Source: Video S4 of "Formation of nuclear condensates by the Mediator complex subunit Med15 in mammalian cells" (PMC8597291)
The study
The authors use immunostaining and live imaging of mouse and human cells to examine how Med15 is distributed in the nucleus, which parts of the protein matter for this, and how it responds to perturbations. One perturbation is 1,6-hexanediol, an aliphatic alcohol often used to study biomolecular condensates. They also measure how immediate early genes respond to serum.

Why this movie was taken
It accompanies the serum-response experiments, in which starved cells are given hexanediol and then serum. It shows one cell of a human T24 (urinary bladder cancer) line stably expressing GFP-tagged human Med15, serum-starved beforehand. Green shows where GFP-Med15 is; there is no second marker. Single panel, live fluorescence imaging, one frame every 10 s, clock in mm:ss from 00:00 to 36:50. Hexanediol (0.5%) was added at 4:00; at 16:10 it was replaced with growth medium containing 20% serum and no hexanediol. No scale bar is visible.

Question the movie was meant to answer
Does the distribution of GFP-Med15 change after each change of medium, and if so how, where and how fast?

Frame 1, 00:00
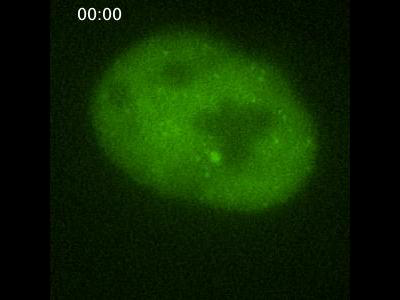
Med15 belongs to the tail module of Mediator, the complex that carries signals from DNA-bound activators to RNA polymerase II. From other work, its KIX domain binds activators, and its long glutamine-rich stretch can pair with itself through coiled coils (PMC7997880); together with disordered parts, this probably lets it gather locally as well as diffuse. In this serum-starved T24 cell, most GFP-Med15 is spread through the nucleoplasm, with little signal beyond the nuclear edge, as expected for a transcription coactivator. It is depleted from one large irregular region and two smaller ones, most likely nucleoli, where polymerase I rather than Mediator-dependent polymerase II dominates.

On this diffuse pool sit one prominent focus, beside the large nucleolus, and a scattering of much fainter puncta. So starvation has not abolished local Med15 accumulation. The puncta could be clusters at active genes or enhancers, while the large focus might be a nuclear body or an effect of the tagged protein's expression; without a second marker, the movie cannot say.

Hexanediol, which weakens many hydrophobic contacts but also has broader effects on chromatin and cells, will test how these foci are held together. Serum, which normally induces immediate early genes within minutes, then comes as hexanediol is removed, so recovery and stimulation will coincide.

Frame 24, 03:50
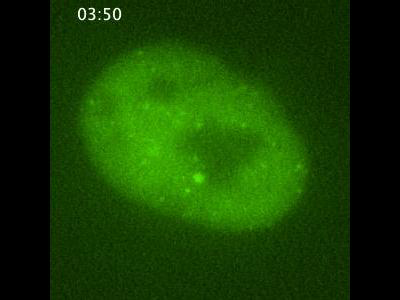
Before hexanediol, Med15 keeps a steady overall arrangement: a dominant diffuse nucleoplasmic pool, exclusion from the presumed nucleoli, and one large focus. The focus stays beside the large nucleolus throughout, even as the whole nucleus shifts and its outline smooths slightly. It therefore moves with the nuclear interior rather than wandering through it, probably because it is tethered to chromatin or the nucleolar periphery, or is simply confined by the crowding around it.

The faint puncta are less constant. Several come and go over tens of seconds, and one near the large focus is clearer by the end. This could reflect Med15 exchanging at short-lived clusters, as seen for Mediator in other live cells, but small movements through the focal plane would look the same.

The signal outside the nucleus rises along with that inside, so the brighter nucleus is not evidence of Med15 accumulation. Later losses of puncta must exceed this baseline turnover to count as a response.

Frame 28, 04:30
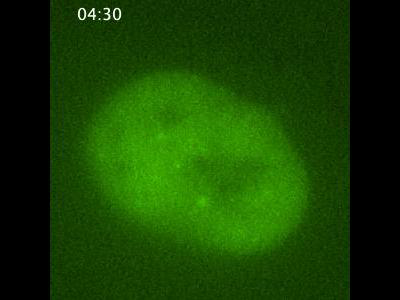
Med15's puncta have mostly disappeared from view within the first half-minute of hexanediol, but this is not yet evidence that they dissolved. At 04:00, as the medium changes, the nucleus jumps sideways and the nuclear edge, nucleoli and large focus all blur together, which is a loss of focus. The edge and nucleoli then sharpen only partly, and small puncta would be the first structures hidden by the remaining blur.

The large focus is more informative. It is lost at 04:00, then visible again beside the large nucleolus from 04:10, though still fainter than before. At least some Med15 there therefore survives this early exposure, and its dimming could be partial release of Med15 or a different optical plane.

The diffuse pool stays nuclear and excluded from the nucleoli, so there is no sign of gross leakage. The nucleus looks more waisted, perhaps from mechanical or osmotic disturbance, or because another level is being imaged.

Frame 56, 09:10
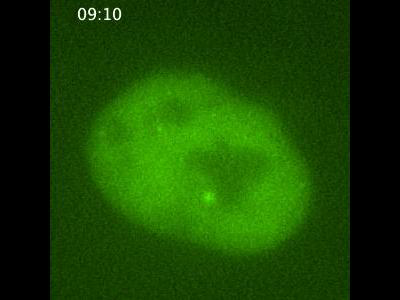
Med15's large focus withstands about five minutes of hexanediol. It stays beside the large nucleolus throughout and grows brighter and more compact, mostly from about 06:00 to 08:20. Over the same period the nucleolar borders sharpen and the small nucleolus near the nuclear edge becomes visible again, so much of this recovery is probably the focus returning to the focal plane. That makes the earlier dimming more likely optical than a release of Med15, although some re-accumulation cannot be excluded.

The faint puncta do not recover in step. Few stand out from 05:20 to 08:20 even as the image sharpens, and by 09:10 only one clear punctum, beside a small nucleolus, and a few weaker ones are visible. This strengthens the case that hexanediol disperses some small Med15 clusters, though a different plane could still hide them.

The large focus may therefore rest on stronger or different contacts, or 0.5%, a low dose compared with many condensate studies, may be too mild to dissolve it. The diffuse pool stays nuclear and excluded from nucleoli.

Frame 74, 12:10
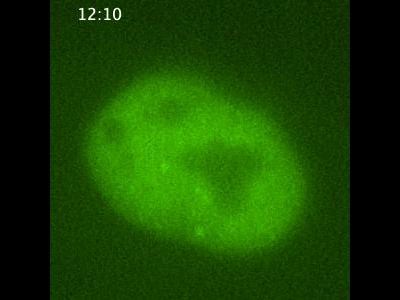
Med15 is still locally concentrated after eight minutes in hexanediol, but which accumulations can be seen has changed. The large focus dims from about 10:00, is compact and bright again at 10:40, then fades from 11:00 to a faint, uneven patch beside the large nucleolus by 12:10. Meanwhile a punctum near the nuclear edge strengthens gradually, from about 10:30, and one deeper in the nucleoplasm emerges at 11:20, where the starved nucleus also had a bright patch. Both are clear at 12:10.

Over the same minutes the large nucleolus takes on a narrower, longer lower end. Loss of one focus together with gain of others therefore probably means that another level of the nucleus is being imaged. Slow dissolution of the focus, with Med15 gathering elsewhere, would look similar, although its rebound at 10:40 argues against steady dissolution up to then.

The two puncta show that some small Med15 clusters survive, or form, in 0.5% hexanediol. They are exceptions: about four or five puncta stand out per frame, against about 14 to 21 before the drug, although the nuclear edge is nearly as sharp. Partial dispersal of the small clusters therefore remains the better reading. The diffuse pool remains nuclear and excluded from nucleoli.

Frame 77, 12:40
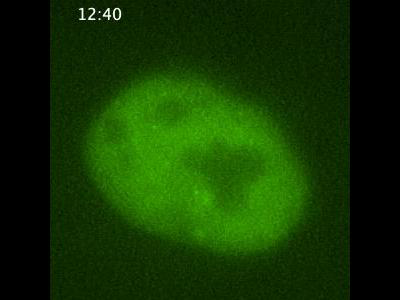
Med15's large focus is still detectable after more than eight minutes in hexanediol, but much weaker than before. At its usual place beside the large nucleolus, the faint patch brightens by 12:20 and is compact at 12:30, with only about half the contrast above the nucleoplasm that it had before the drug. By 12:40 it is diffuse again, with a smaller point next to it, much as at 12:10. Such a rapid, reversible change at a fixed site favours a persistent body drifting through the focal plane over Med15 dispersing and reassembling. Partial loss of Med15 from that body is still possible.

The small accumulations change independently. The deeper nucleoplasmic punctum is gone by 12:20 and does not return even when the focus looks as it did at 12:10, while the one near the nuclear edge weakens. A tiny punctum beside a small nucleolus reappears at 12:20 and persists, at the place where one stood at 09:10 and before the drug. Its return there favours a durable site, perhaps on chromatin, brought back into view, although real exchange of Med15 cannot be excluded.

The general dimming after 12:10 also affects the background, so it does not show Med15 loss.

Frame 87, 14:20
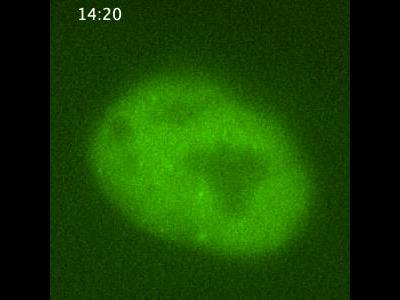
Med15 remains locally concentrated after ten minutes in hexanediol, but the accumulation beside the large nucleolus has changed character. The broad patch there fades, while the smaller point next to it, already present at 12:40, persists and is the sharpest spot at this site by 14:20. The large focus has not regained its compact form in the frames seen since 12:30: it may be shrinking or releasing Med15, or may simply lie outside the focal plane.

The punctum near the nuclear edge strengthens, mostly from 14:00, and the deeper nucleoplasmic one, lost at 12:20, is faintly visible again at 13:20 and 14:20. The tiny one beside a small nucleolus lasts until 14:00 and is lost by 14:20, when another appears on that nucleolus's far side. That nucleolus blurs as the other small one sharpens, so slight tilt probably explains part of this exchange; real cluster turnover could explain the rest. Returns to the same places suggest that some Med15 sites outlast their visibility even in the drug.

Nucleoplasm and background brighten together, giving no evidence of extra Med15, which stays nuclear and excluded from nucleoli.

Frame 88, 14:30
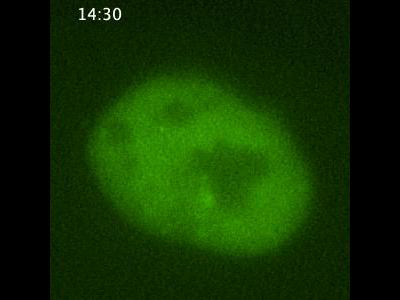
Med15's large accumulation beside the large nucleolus is visible again after more than ten minutes in hexanediol. Within one 10 s step the sharp point there is lost and a broader patch stands out against the nucleolar border, at the original position of the focus but with only about half its pre-drug contrast. Elsewhere, the punctum near the nuclear edge and the one on the far side of the small nucleolus disappear, while a tiny punctum is again visible on that nucleolus's near side, where one was lost by 14:20.

That small nucleolus sharpens and the large one's lower end looks shorter, so these exchanges most likely reflect a return to an earlier imaging level rather than Med15 dissolving and reassembling at several sites at once. Some Med15 accumulation therefore persists at this site. Its weakness at a level that brings other sites back makes partial loss plausible, though the level may not match exactly.

Nucleoplasm and background dim together, so this is not evidence of Med15 loss; the diffuse pool stays nuclear and excluded from nucleoli.

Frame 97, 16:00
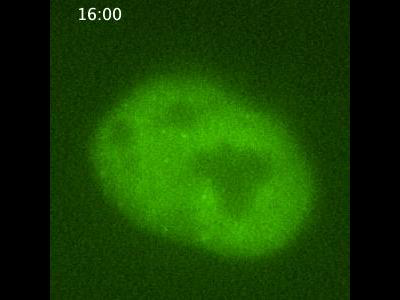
Med15 still forms local accumulations after twelve minutes in 0.5% hexanediol, just before the drug is removed. The one beside the large nucleolus stands out best around 15:00, then becomes patchier and by 16:00 is a weak haze around a sharp point. The lower end of the large nucleolus lengthens and narrows over the same time, as it did at 12:10 and 14:20, so a change of imaging level again probably explains much of this. Slow loss of Med15 from the body remains possible.

Small clusters become more visible rather than fewer. The punctum beside the small nucleolus lasts throughout, and a second, brighter one between it and the large nucleolus is present by 15:10 and persists to 16:00; none was seen there before the drug. Weaker puncta reappear near the nuclear edge. About ten puncta now stand out per frame, roughly twice as many as a few minutes earlier but still below the 14 to 21 of the starved nucleus. Hexanediol therefore thins the small Med15 clusters without abolishing them, and some form, return or come into focus while it is present.

Nucleoplasm and background brighten together, so this is not Med15 gain. This variable pattern is the baseline for judging the serum response.

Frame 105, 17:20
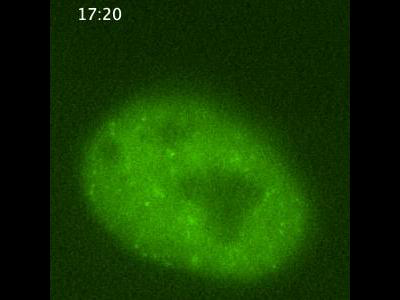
The nucleus swells and Med15 becomes visible in more small accumulations within about a minute of hexanediol being replaced by serum. Nuclear area, steady near its 16:00 value throughout the drug, is about 3% larger by 16:50 and 5 to 6% larger by 17:20. Removing a dissolved alcohol could draw water in osmotically, though serum and the new medium may contribute.

The two puncta near the small nucleolus were already present at 16:00, so they are not new, but from 16:20 others join them on its far side, at the large nucleolus's border and at the nuclear edge. By 17:10 to 17:20 puncta also lie deep in the nucleoplasm, and more stand out than at any earlier time. Weak contacts restored by washout could let Med15 cluster this fast. Serum signalling can also reach the nucleus within minutes, so the two causes cannot be separated here. A new imaging level contributes: the nucleus jumps at 16:10, and its upper edge and the small nucleolus blur by 17:20. Persistence of the extra puncta will help to decide.

The site beside the large nucleolus does not regain its compact focus; it alternates between a sharp point and a patch. Most Med15 remains diffuse and excluded from nucleoli, so any recruitment involves a small fraction.

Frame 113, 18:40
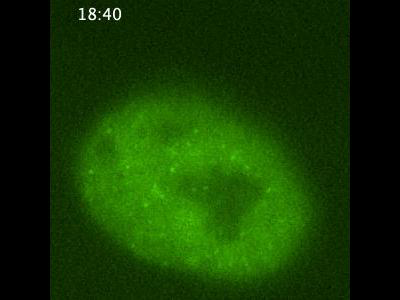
Med15 keeps forming numerous small accumulations two and a half minutes into washout and serum, in a nucleus that has grown about 10% in area since 16:00. Most of the swelling is over by 17:30. In yeast, nuclei can swell this fast after a drop in outside osmolarity (PMC9410708).

The pair along the large nucleolus's upper border can be followed from 17:30 to 18:40, so some clusters last at least a minute. Others change with imaging level: a group beside the large nucleolus weakens from 17:30 to 18:00 while the nuclear edge is sharper, then returns from 18:10 as the edge blurs and peripheral puncta fade. More than thirty puncta stand out per frame, against about ten just before washout, with the nuclear edge equally sharp. That favours a real gain, through restored weak contacts, serum-driven recruitment or the swelling itself, over a focus effect alone.

The old large-focus site keeps a point within a patch until about 18:10, then only haze by 18:40, probably partly through the same drift. Two faint points over the large nucleolus at 18:40 more likely lie above or below it than inside, since Med15 otherwise remains excluded there. The diffuse pool still dominates.

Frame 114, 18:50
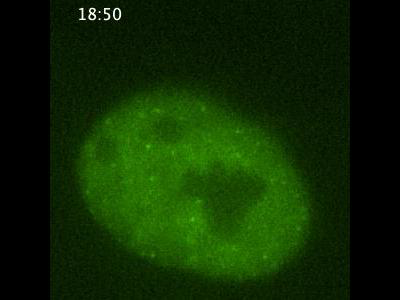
Med15 clusters occupy several levels of the nucleus, and this 10 s step probably samples a different set of them rather than catching widespread dissolution and reassembly. Puncta left of the large nucleolus and along its upper border are lost or much fainter, while others appear near the small nucleolus and close to the upper and lower nuclear edges. The nuclear edge and small nucleolus sharpen at the same moment, as expected for a change of imaging level. Some fast cluster turnover could be mixed in.

A sharp Med15 point within a patch is again visible beside the large nucleolus, at about the old large-focus site, so its haze at 18:40 did not mean complete loss. The two points over that nucleolus vanish and leave it evenly depleted, which supports their having lain above or below it.

Puncta remain numerous at this level too, consistent with a gain after washout and serum, though one plane cannot give the total. Nucleus and background dim together, so this is not evidence of Med15 loss.

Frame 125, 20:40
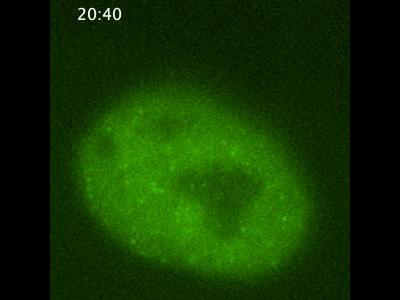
Med15's clusters appear to hold their places in the nucleus for about two minutes, even though different sets come into view. By 20:40 much of the 18:40 pattern has returned: the group left of the large nucleolus, visible again from 20:00, and two faint points over that nucleolus, while the upper nuclear edge blurs. Such a joint return favours persistent clusters at another imaging level over dissolution and chance reassembly at the same sites. The clusters along the large nucleolus's upper border are clear again from 19:10 to 19:40 and still partly visible at 20:40, so this site outlasts the minute I gave it earlier. Tethering to chromatin would explain this stability, but is a guess.

At the old large-focus site, Med15 shows a sharp point until 19:50, then only haze, as at 18:40. More than four minutes after washout and serum, no compact focus has reformed in view. The nucleus keeps its enlarged size, about 12% above its area at 16:00, and puncta remain numerous, with little further increase. Nucleus and background brighten together, so this is not Med15 gain.

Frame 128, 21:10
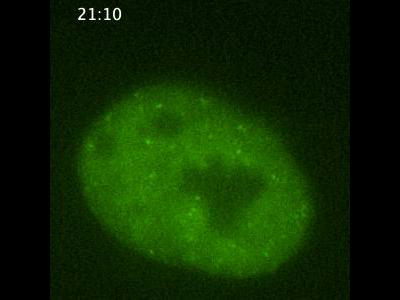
Med15's clusters again prove longer-lived than their visibility in any one frame suggests. Within one 10 s step after 20:40, the group left of the large nucleolus fades and the two points over that nucleolus are lost, while puncta appear on both sides of the small nucleolus and at the nuclear edge as these borders sharpen. This largely reverses the shift seen by 20:40 and resembles the 18:50 arrangement, so a change of imaging level is more likely than many clusters dissolving and forming together. The pair flanking the small nucleolus and one cluster at the nuclear edge then persist to 21:10, consistent with anchoring to chromatin, though other clusters vary.

At the old large-focus site, Med15 shows a point against the nucleolar border from 20:50, joined by 21:10 by sharper points within the patch below. That could be several small clusters, or remnants of the former body, but no single compact focus has returned five minutes after washout and serum. Nucleus and background dim together, giving no evidence of Med15 loss.

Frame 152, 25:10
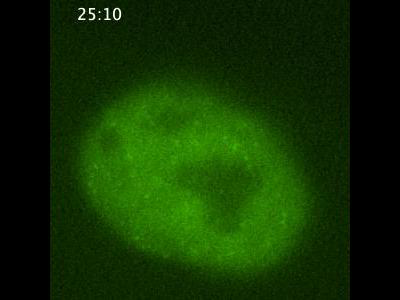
Med15's small accumulations become less distinct by nine minutes after washout and serum, but hardly fewer. The loss of contrast is gradual, mainly from 22:30, as the nuclear edge and the upper small nucleolus blur while the other small nucleolus stays distinct. About 32 puncta still stand out per frame near the end, against about 35 at 21:00 to 22:00, so drift to another level explains most of the change and the clustering itself largely continues.

Some Med15 sites stay recognisable. Below the upper small nucleolus, the outer of two puncta fades by about 22:30, whereas the one nearer the large nucleolus stays clear to 23:10 and is still visible at 24:20. Above the large nucleolus, distinct points at 21:50 give way to haze by 23:10, then a small group is clear again by 25:10. A group left of that nucleolus and faint points over it return by about 24:10, recalling 20:40, which again supports clusters at fixed sites, probably on chromatin.

At the old large-focus site, the points seen at 21:10 give way to one sharp point at 21:50 and only a hazy patch from about 22:20; no compact focus reforms in view. Nucleus and background brighten together, so this is not Med15 gain.

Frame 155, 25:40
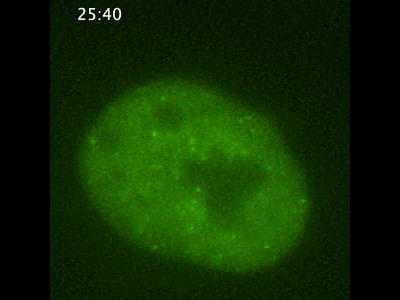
Med15's small clusters, blurred at 25:10, are sharp again within one 10 s step. They are visible below the upper small nucleolus, above the large nucleolus's near corner and along its inner border, as the nuclear edge and upper small nucleolus sharpen. The group seen above the large nucleolus at 25:10 is lost and the other small nucleolus blurs, so this is most likely a different level rather than a burst of assembly.

The puncta below the upper small nucleolus and at the nuclear edge beside the other small one stand where puncta stood in the starved nucleus before the drug. Med15 therefore concentrates again at some of the same places, perhaps on chromatin, although individual molecules could still exchange there.

At the old large-focus site, a Med15 point against the nucleolar border persists from 25:20 to 25:40, with small points in the patch below, much as at 21:10. No compact focus has reformed in view over nine minutes after washout, although landmarks of the pre-drug imaging level are back. That makes real loss or dispersal of much of its Med15 more likely than defocus alone. Nucleus and background dim together, so this is not Med15 loss.

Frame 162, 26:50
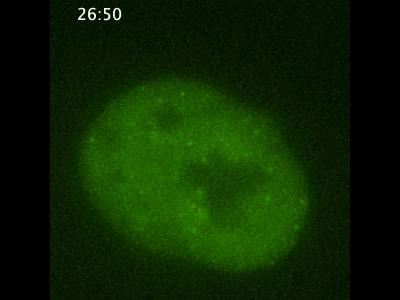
Med15's small clusters persist in several places more than ten minutes after washout and serum, with no clear general rise or fall. The punctum below the upper small nucleolus weakens at 25:50, recovers by 26:00 and remains visible until 26:40. Such a return at one fixed place suggests a durable site, perhaps on chromatin. At the old large-focus site, the point against the nucleolar border fades by 26:20 while one in the patch below sharpens and lasts to 26:40, so Med15 stays enriched there without a compact focus.

At 26:50 both that point and the small-nucleolus punctum are lost to haze within 10 s, while puncta appear right of the large nucleolus and along the nuclear edge. The upper small nucleolus sharpens and the other blurs, favouring a new imaging level over coordinated dissolution, although real loss of individual clusters remains possible. Nucleus and background dim together, so this is not Med15 loss.

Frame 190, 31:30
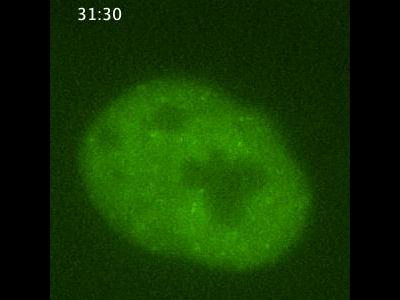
Med15 keeps forming small clusters at recurring sites fifteen minutes after washout and serum, with no clear sign that clustering is being switched off. The punctum below the upper small nucleolus, lost to haze at 26:50, is visible again at 27:40 and especially clear at 30:40. One beside the other small nucleolus, near the nuclear edge, stays visible throughout. A pair near the upper nuclear edge is recognisable from 28:20 onward, consistent with chromatin anchoring, although Med15 molecules may still exchange there.

Around the large nucleolus, Med15 puncta change more: one at its left tip is clear at 27:30 and fades after about 28:10, one near its upper corner stands out at 30:00, another further along at 30:40, and a looser group at 31:30. Gradual loss of puncta at the opposite nuclear edge and changing nucleolar outlines suggest some drift in level, but real turnover could contribute.

At the old large-focus site, a border point persists while the patch below briefly shows a compact spot at 29:00 to 29:10, at the place of the original focus but with about half its contrast, then resolves into small points by 31:30. A remnant of that body may therefore persist. Nucleus and background brighten together, so this is not Med15 gain.

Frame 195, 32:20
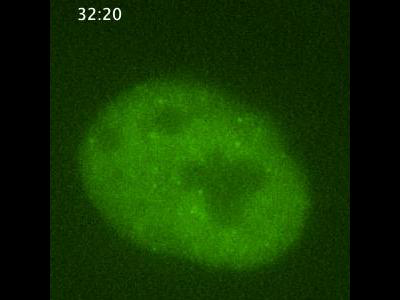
Med15's small clusters persist sixteen minutes after washout and serum, while the details of individual sites keep changing. Above the large nucleolus, the loose group fades by 31:40, then one sharp punctum stands out there from 32:00 to 32:20. The pair near the upper nuclear edge becomes dominated by one point over the same period. Nearby clusters could be losing Med15 or merging, but slight focal drift could equally leave one member of each group in view.

Left of the large nucleolus, a Med15 punctum is visible at 31:40 to 31:50, is nearly lost by 32:10, and reappears at 32:20 with several others. Clusters were seen in this region at 20:40 and 24:30, so this probably reveals durable sites again rather than a fresh serum response.

At the old large-focus site, the border point persists while the patch below weakens slightly by 32:20. Med15 stays enriched there, still without a compact focus; most of it remains diffuse and excluded from nucleoli.

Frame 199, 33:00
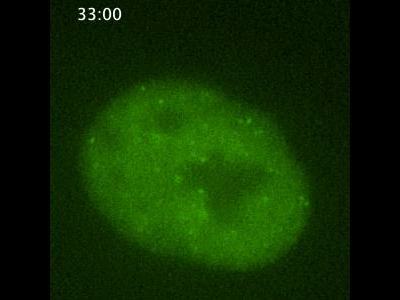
Med15's clusters remain numerous almost seventeen minutes after washout and serum, but the set in view changes again. Between 32:20 and 32:30, the points further left of the large nucleolus and the sharp one above it fade, while puncta appear along the right nuclear edge, where at least one stays visible to 33:00. Nucleus and background dim in the same step, so this is not Med15 loss, and simultaneous changes at separate sites favour a new imaging level over coordinated turnover.

One change is more gradual: Med15 becomes more distinct at the left tip of the large nucleolus from 32:20, forming a small cluster by 33:00. A punctum stood at the same tip at 27:30, so this is probably a recurring, perhaps chromatin-bound site drifting back into focus, although renewed recruitment to it cannot be excluded.

At the old large-focus site, the border point persists throughout, whereas the patch shows a brief point at 32:40 and is otherwise hazy, with no compact focus. The border point may therefore be a separate, stably anchored cluster.

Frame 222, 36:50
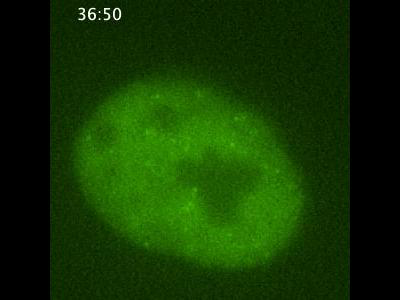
Med15 remains mostly diffuse, with small clusters at familiar sites, more than twenty minutes after washout and serum. Clustering has declined modestly: about 26 puncta stand out per frame, against 35 to 40 around 19:00 to 22:00, although the nuclear edge is at least as sharp. They still exceed the 14 to 21 of the starved nucleus, which remains about 10% larger than at 16:00. The small cluster at the large nucleolus's left tip is gone by 33:40, as the right-edge puncta also fade, as expected if this recurring site drifts in and out of focus.

Other sites last longer. The punctum below the upper small nucleolus is strongest around 35:30 and weakens by 36:50, while one above the large nucleolus stays visible from 34:20 to the end. This fits durable sites, perhaps on chromatin, whose Med15 content or focal position varies.

At the old large-focus site, the border point persists beside a patch that tightens around 36:10, then spreads again. Med15 stays enriched there, but no compact focus like the original reforms in view. Since other pre-drug landmarks are in focus, that body has probably lost or dispersed much of its Med15, though a shifted position in the swollen nucleus could hide some. Nucleus and background brighten together, so this is not Med15 gain.

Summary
Med15, in Mediator's tail, links activators to polymerase II. From other work, its KIX domain binds activators and its glutamine-rich stretch can self-associate (PMC7997880). In this starved cell (00:00–03:50), most GFP-Med15 is diffuse in the nucleoplasm and excluded from presumed nucleoli. It also forms one compact focus beside the large nucleolus, plus about 14 to 21 faint, changing puncta in view.

On hexanediol addition (04:00), the puncta disappear as focus is lost, and only about five per frame are seen from 06:00 to 14:20, rising to about ten by 15:20–16:00. The large focus recovers by 08:20 to near its former contrast, but has about half of it at 12:30 and is then mainly a variable patch with a nearby point.

From 16:20, just after washout and serum, more puncta appear, reaching 35 to 40 per frame by 18:50–20:40. The nucleus swells about 10% in area by 18:00 and stays enlarged. Puncta persist at recurring sites to 36:50, though down to about 26. The original compact focus does not reform in view. The diffuse, nucleolus-excluded pool dominates throughout.

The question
Yes, for the small clusters. Hexanediol does not rearrange the bulk of Med15, but puncta become sparse while the nuclear edge is nearly as sharp as before, so real thinning is likely. Blur at 04:00 hides how fast. In the paper's Video S1, another cell keeps a sharp edge and loses most puncta by the 03:40 addition frame, while its large foci survive.

After the second change, puncta increase across the nucleoplasm and near nuclear and nucleolar borders within one to two minutes, at matched edge sharpness, so a real gain is likely. Washout and serum coincide here. In Video S1, puncta return within about ten seconds of hexanediol's replacement by growth medium, so washout may suffice, though that medium may also contain serum. One drifting plane and one cell limit the counting.

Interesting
1. The nucleus swells soon after washout, as Med15 puncta increase. Osmotic loosening of chromatin promotes polymerase II engagement in other cells (PMC5940679), so swelling might aid clustering. Sure of the larger outline, unsure of cause. Video S1's nucleus expands only about 3% in the first minutes. Test with washout at matched osmolarity, with and without serum, and nuclear volume from z-stacks.

2. Puncta return to the same places: 15 of 36 pre-drug sites are occupied again at 27:00–30:20, against about two expected by chance, and some are visible in the drug. Chromatin may hold these sites. Fairly sure of the sites, unsure of the tether. Test with labelled chromatin, 3D tracking and FRAP.

3. The large focus behaves differently from the puncta: it outlasts them in the drug, then does not regain its strength even when pre-drug landmarks return to focus; a half-strength spot shows at its place at 29:10. It may be another kind of body that slowly loses Med15. Moderate confidence. Test with z-stacks, nuclear-body and Mediator markers, and endogenously tagged Med15.

